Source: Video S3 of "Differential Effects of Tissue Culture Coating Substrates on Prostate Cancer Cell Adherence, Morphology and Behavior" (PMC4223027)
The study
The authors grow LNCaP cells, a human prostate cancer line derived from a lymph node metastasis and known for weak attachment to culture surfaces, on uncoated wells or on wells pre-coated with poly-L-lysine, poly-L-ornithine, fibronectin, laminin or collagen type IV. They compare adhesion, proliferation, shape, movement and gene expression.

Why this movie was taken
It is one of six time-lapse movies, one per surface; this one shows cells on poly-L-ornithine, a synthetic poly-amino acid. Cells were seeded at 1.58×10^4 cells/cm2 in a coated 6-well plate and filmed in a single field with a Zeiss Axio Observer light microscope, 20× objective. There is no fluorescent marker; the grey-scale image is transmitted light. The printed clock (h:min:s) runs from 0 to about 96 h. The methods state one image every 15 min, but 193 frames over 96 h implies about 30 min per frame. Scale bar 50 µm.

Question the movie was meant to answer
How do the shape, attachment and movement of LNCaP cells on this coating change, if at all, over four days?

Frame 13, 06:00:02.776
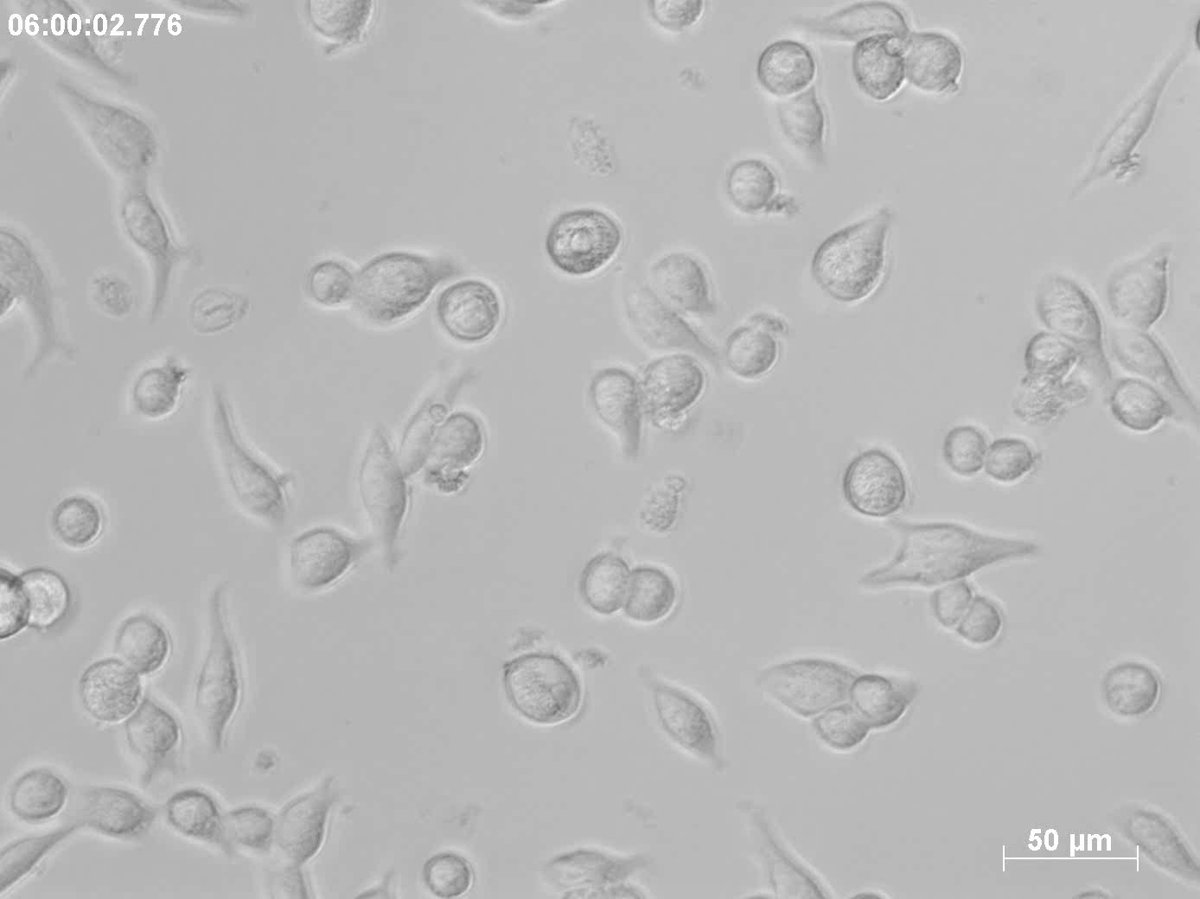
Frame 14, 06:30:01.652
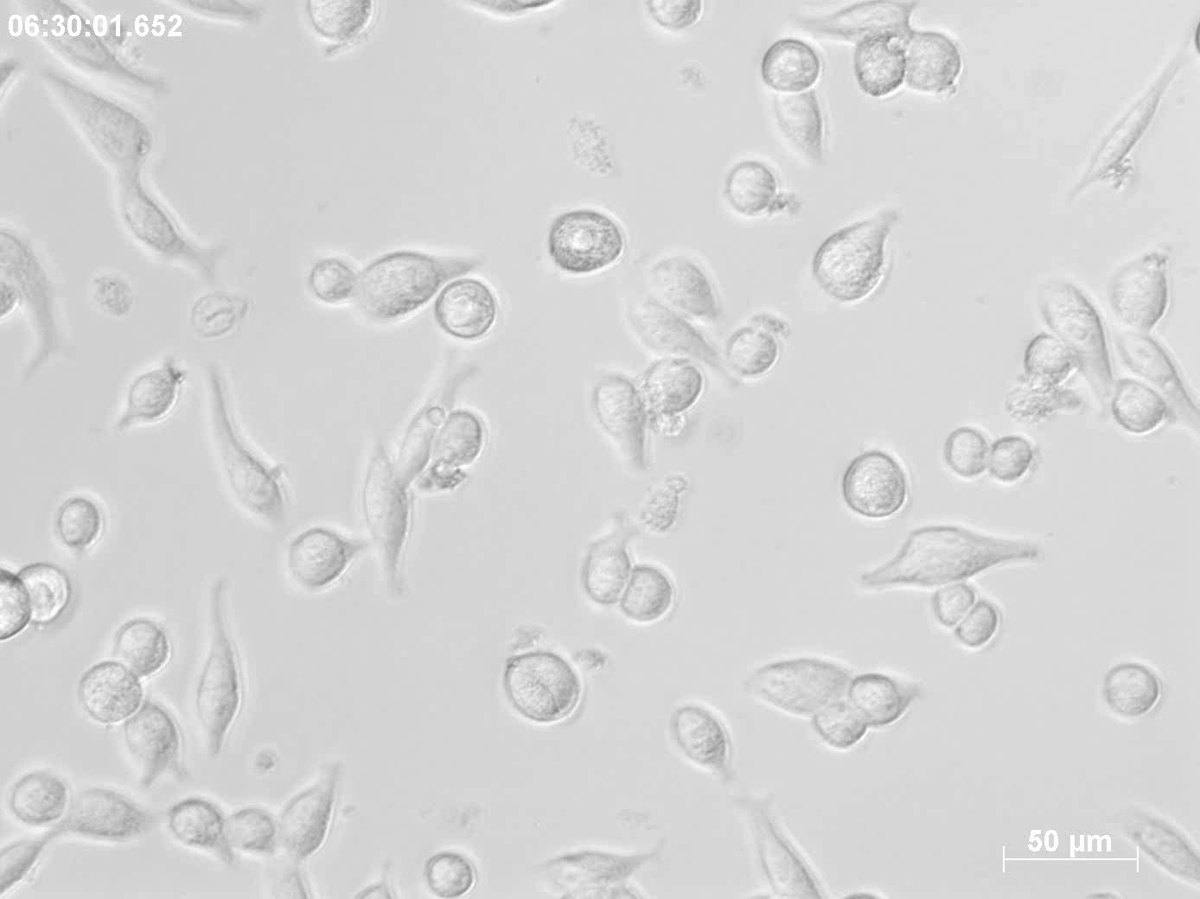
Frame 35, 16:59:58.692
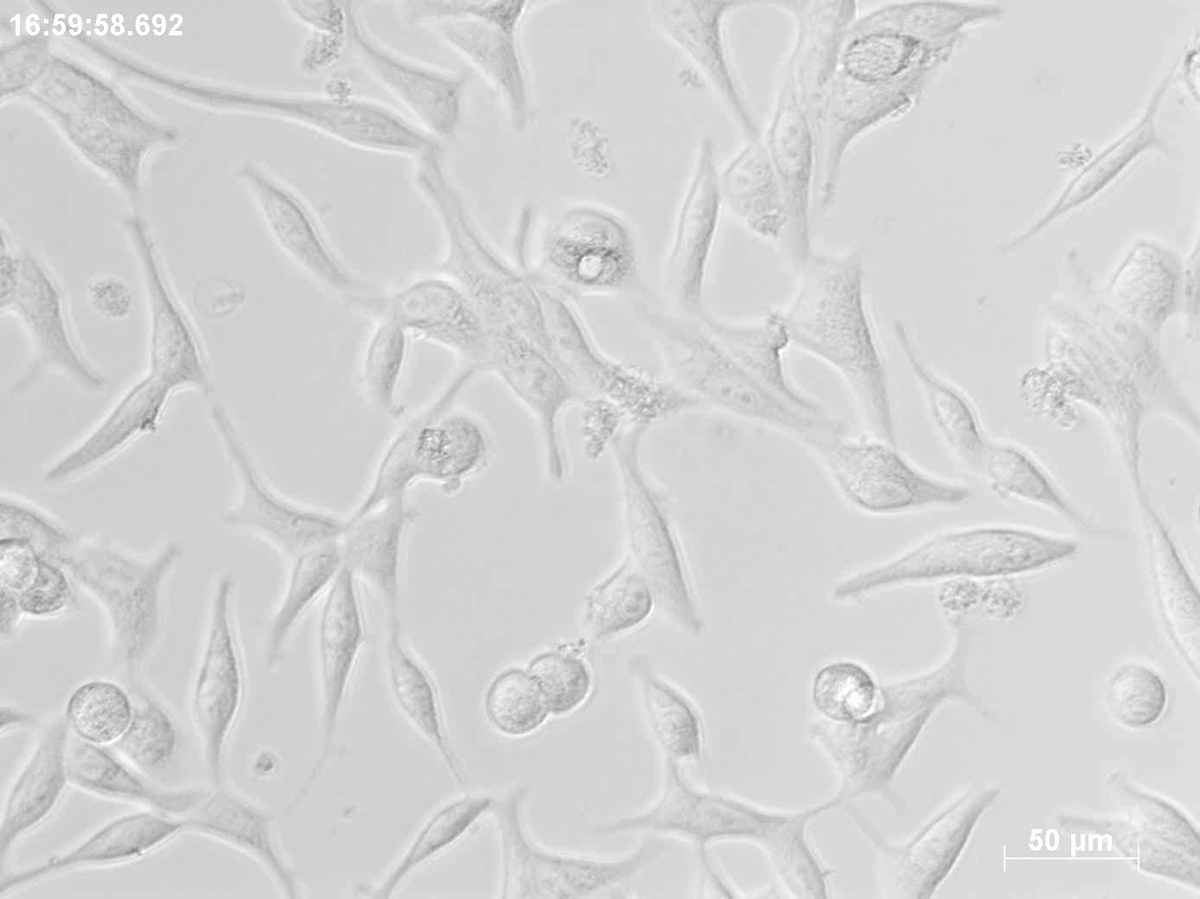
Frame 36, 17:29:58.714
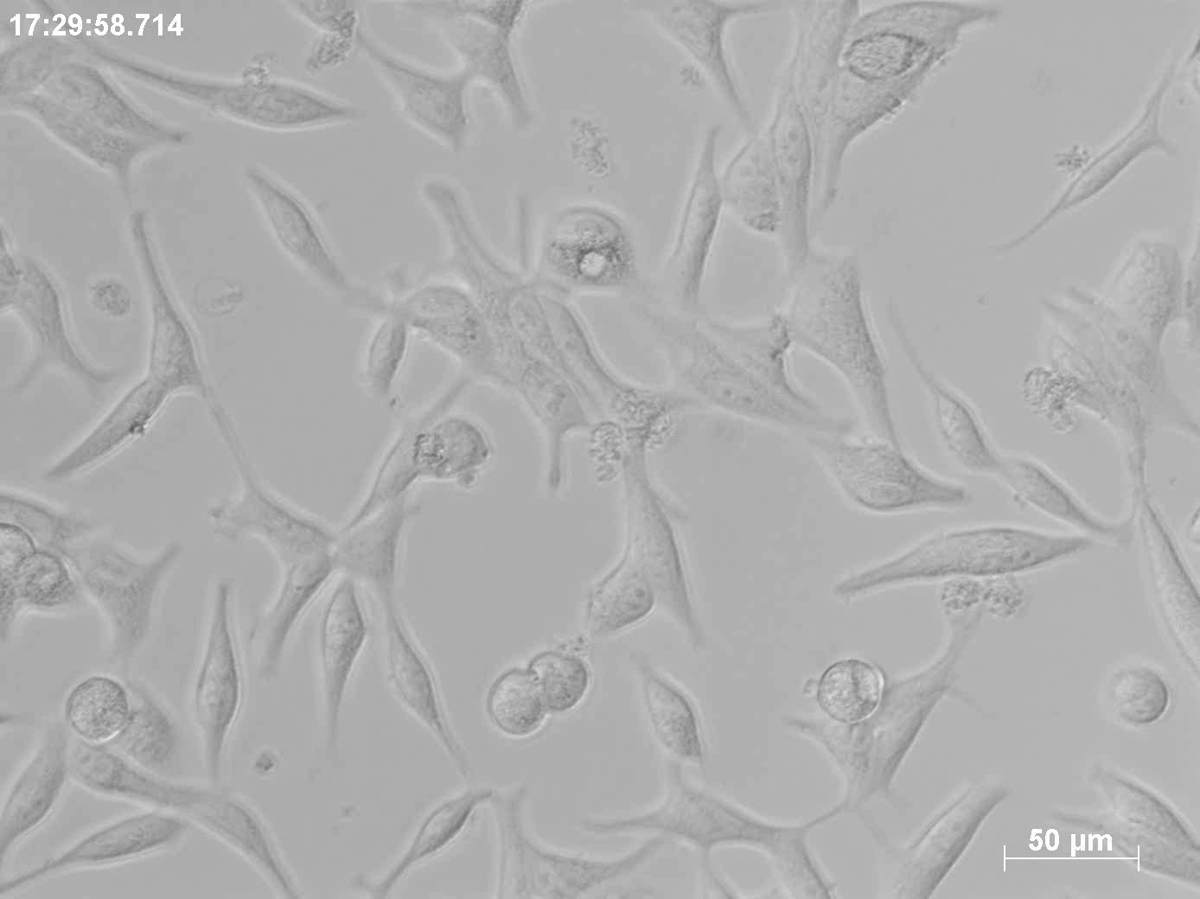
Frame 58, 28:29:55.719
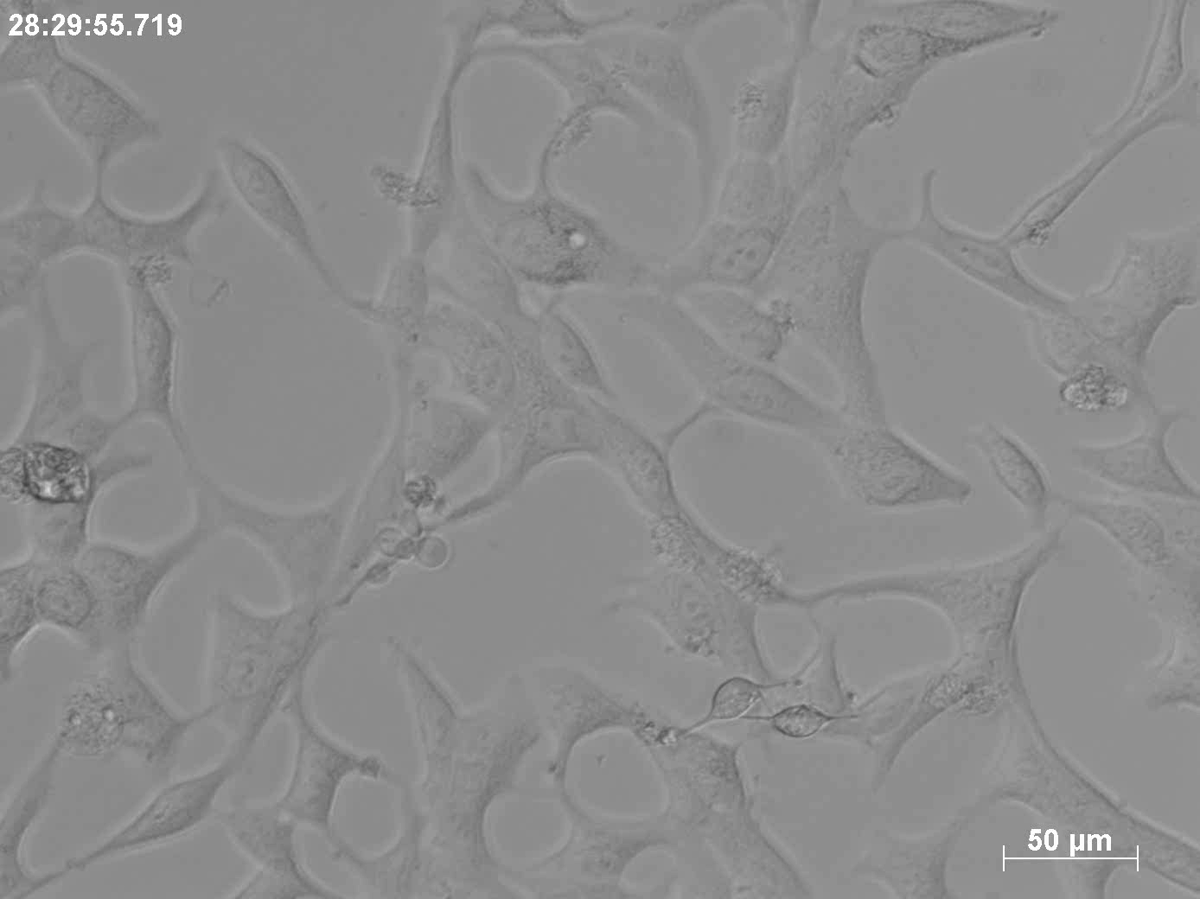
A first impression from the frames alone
Daughters' respreading speed follows whether the mother had spread before mitosis. Seen: daughters of already spread cells (divisions near 12, 32, 37 and 64 h) regain tapered or cornered shapes within about an hour. Pairs from spheres that had never spread (about 2:30 and 15:00) stay round for roughly 12 and 6 h. The 12:00 and 15:00 divisions occur in the same field, and the slower one is the later, so culture age alone does not explain it. Known: persistent integrin adhesions and retraction fibres can guide respreading in other cells. Inference: a weakly adherent line on a ligand-free polycation may pass 'spreading competence' to daughters through a physical footprint. Few cases, and one daughter of a sphere tapered early.

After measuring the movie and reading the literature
Unspread mothers' daughters flatten at erratic times
In 10 of 10 scored divisions of already flattened prostate cancer cells a daughter flattened again within about an hour, whereas after 12 divisions of cells that had never flattened the wait ran from half an hour to twelve hours, so the slow cases are real but a mother that never flattened does not make her daughters slow as a rule.

The decisive test, divisions matched for time, surface and neighbours, could not be run: too few overlap. What follows is a by-eye, unblinded sample.

LNCaP cells seeded on poly-L-ornithine start as spheres and flatten one by one over many hours; some divide while still spheres. The first reader saw two such pairs stay round for about 12 and 6 h, while daughters of flattened cells recovered within about an hour, and proposed that the mother's footprint passes on the ability to spread.

Both slow pairs are real: one divides at 2:30 and stays round until 14:30-15:00, the other divides at 15:00 and stays round until about 20:30. The movie is steady. Fast respreading is also real: in 10 of 10 scored divisions of flattened cells, in three movies, a daughter was shaped again within 1 h. One further cell, round for about 3 h, could not be timed.

The rule does not hold for every case. Of 12 never-spread mothers with surviving daughters, 4 had a daughter flattened within 1 h; the range was 0.5-12 h, median 3 h. In the same field a sphere dividing at 5:30 gave early daughters; on poly-L-lysine one dividing at 3:30 gave two by 4:00. The groups still differ (p = 0.002), but 10 of 12 unspread mothers divided by 5:30 and no scored flattened mother before 10:00. In the small overlap two unspread pairs were slow and two flattened mothers' daughters fast, which favours the first reader.

Undivided spheres offer a simpler account. On poly-L-ornithine their first flattening ranged from 1 h to about 21 h, median about 5 h (n = 25, rough). The 4 pairs that could be compared fall within the waits of undivided cells of the same age, the 12 h pair at the 15% tail. My inference is that division leaves the first-spreading wait running, and that late-dividing spheres are a selected slow set. Slow pairs also occur on fibronectin and uncoated plastic, so a ligand-free polycation is not the reason. In 4 of 6 slow pairs spreading followed the arrival of a flattened neighbour, without a test against chance.

The source paper's figures and passages examined give population attachment and shape, not divisions. Footprint memory along retraction fibres is published in other cells. What is left as new is a short list of divisions before first spreading. The contrast is partly confirmed; inheritance of spreading ability is not supported, and its mechanism was never imaged.

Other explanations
1. Neighbour contact releases isolated round pairs. Seen, for: 4 of 6 slow pairs (E, N2, R1, R2) begin spreading within about 0.5-2 h of being reached by a spread neighbour, as does one pre-existing fibronectin pair. Against: P3 and the first daughter of B spread without touching a spread neighbour, and A has no clear contact. No contact-time null was computed, and neighbours become more common with time. 35% as a main factor for late release; not exclusive of the best explanation.
2. Inherited physical footprint or retraction fibres (the first reader's reading). For: 10 of 10 spread-mother divisions respread in 1 h or less, p = 0.002, and the small time overlap leans this way; footprint memory is published in other cells. Against: 4 of 12 never-spread mothers had equally fast daughters; fibres and adhesions were not imaged. 15% as the cause of the split.
3. Culture age or coating conditioning. For: near-complete confounding of mother state with clock time. Against as sole cause: E at 15:00 is slow while 10:00 and 12:00 are fast, and P3 at 3:30 is fast. 15% as sole cause.
4. Surface: 3 of 3 PLL pairs were fast while PLO, uncoated and fibronectin were mixed. Pooling surfaces may distort the comparison; too few to test.
5. Sick or abnormal cells. For: C's daughters die, A's pair looks smaller with blebs, E is very large with attached debris. Against: A and E daughters later spread. 10% for A and E.
6. Imaging artefact: no drift, duplicates or meaningful saturation. Below 2%.

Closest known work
Nearest opened: PMC7614879. It states that daughters respread along retraction fibres to re-occupy the mother's interphase footprint, and measures post-mitotic respreading by bright-field in MCF10A with and without Ras. Same: respreading linked to the mother's prior adhesion. Differs: other cells, Ras comparison, and the passages read contain no mothers that never spread.
PMC10104879 (opened): mitotic HeLa cells start integrin adhesion but cannot reinforce it or spread during mitosis. Does not, in the passages read, time daughters of never-spread cells.
PMC9106588 and PMC6122981 (not opened; abstract openings): adhesion control at mitotic entry.
Source PMC4223027 (passages read): population attachment only.
Left as new: only the descriptive list of 12 divisions before first spreading and their erratic delays. No such comparison was found in 5 short searches, which is weak evidence of absence.

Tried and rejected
Automatic outline tracking of pairs failed once neighbours merged, and tighter boxes still touched their edges; only the isolated control sphere and coarse area of pair E were usable, so delays are by eye. A time-matched test was not possible: about two unambiguous divisions per class overlap, and they lean toward the first reader. No null for neighbour contact was computed. Laminin and collagen IV were not scored. The rule 'unspread mother, slow daughters' was rejected on 4 of 12 counterexamples (B, P1, P2, P3); P2 is weaker because it flattened without points, and P1 rests on one daughter.

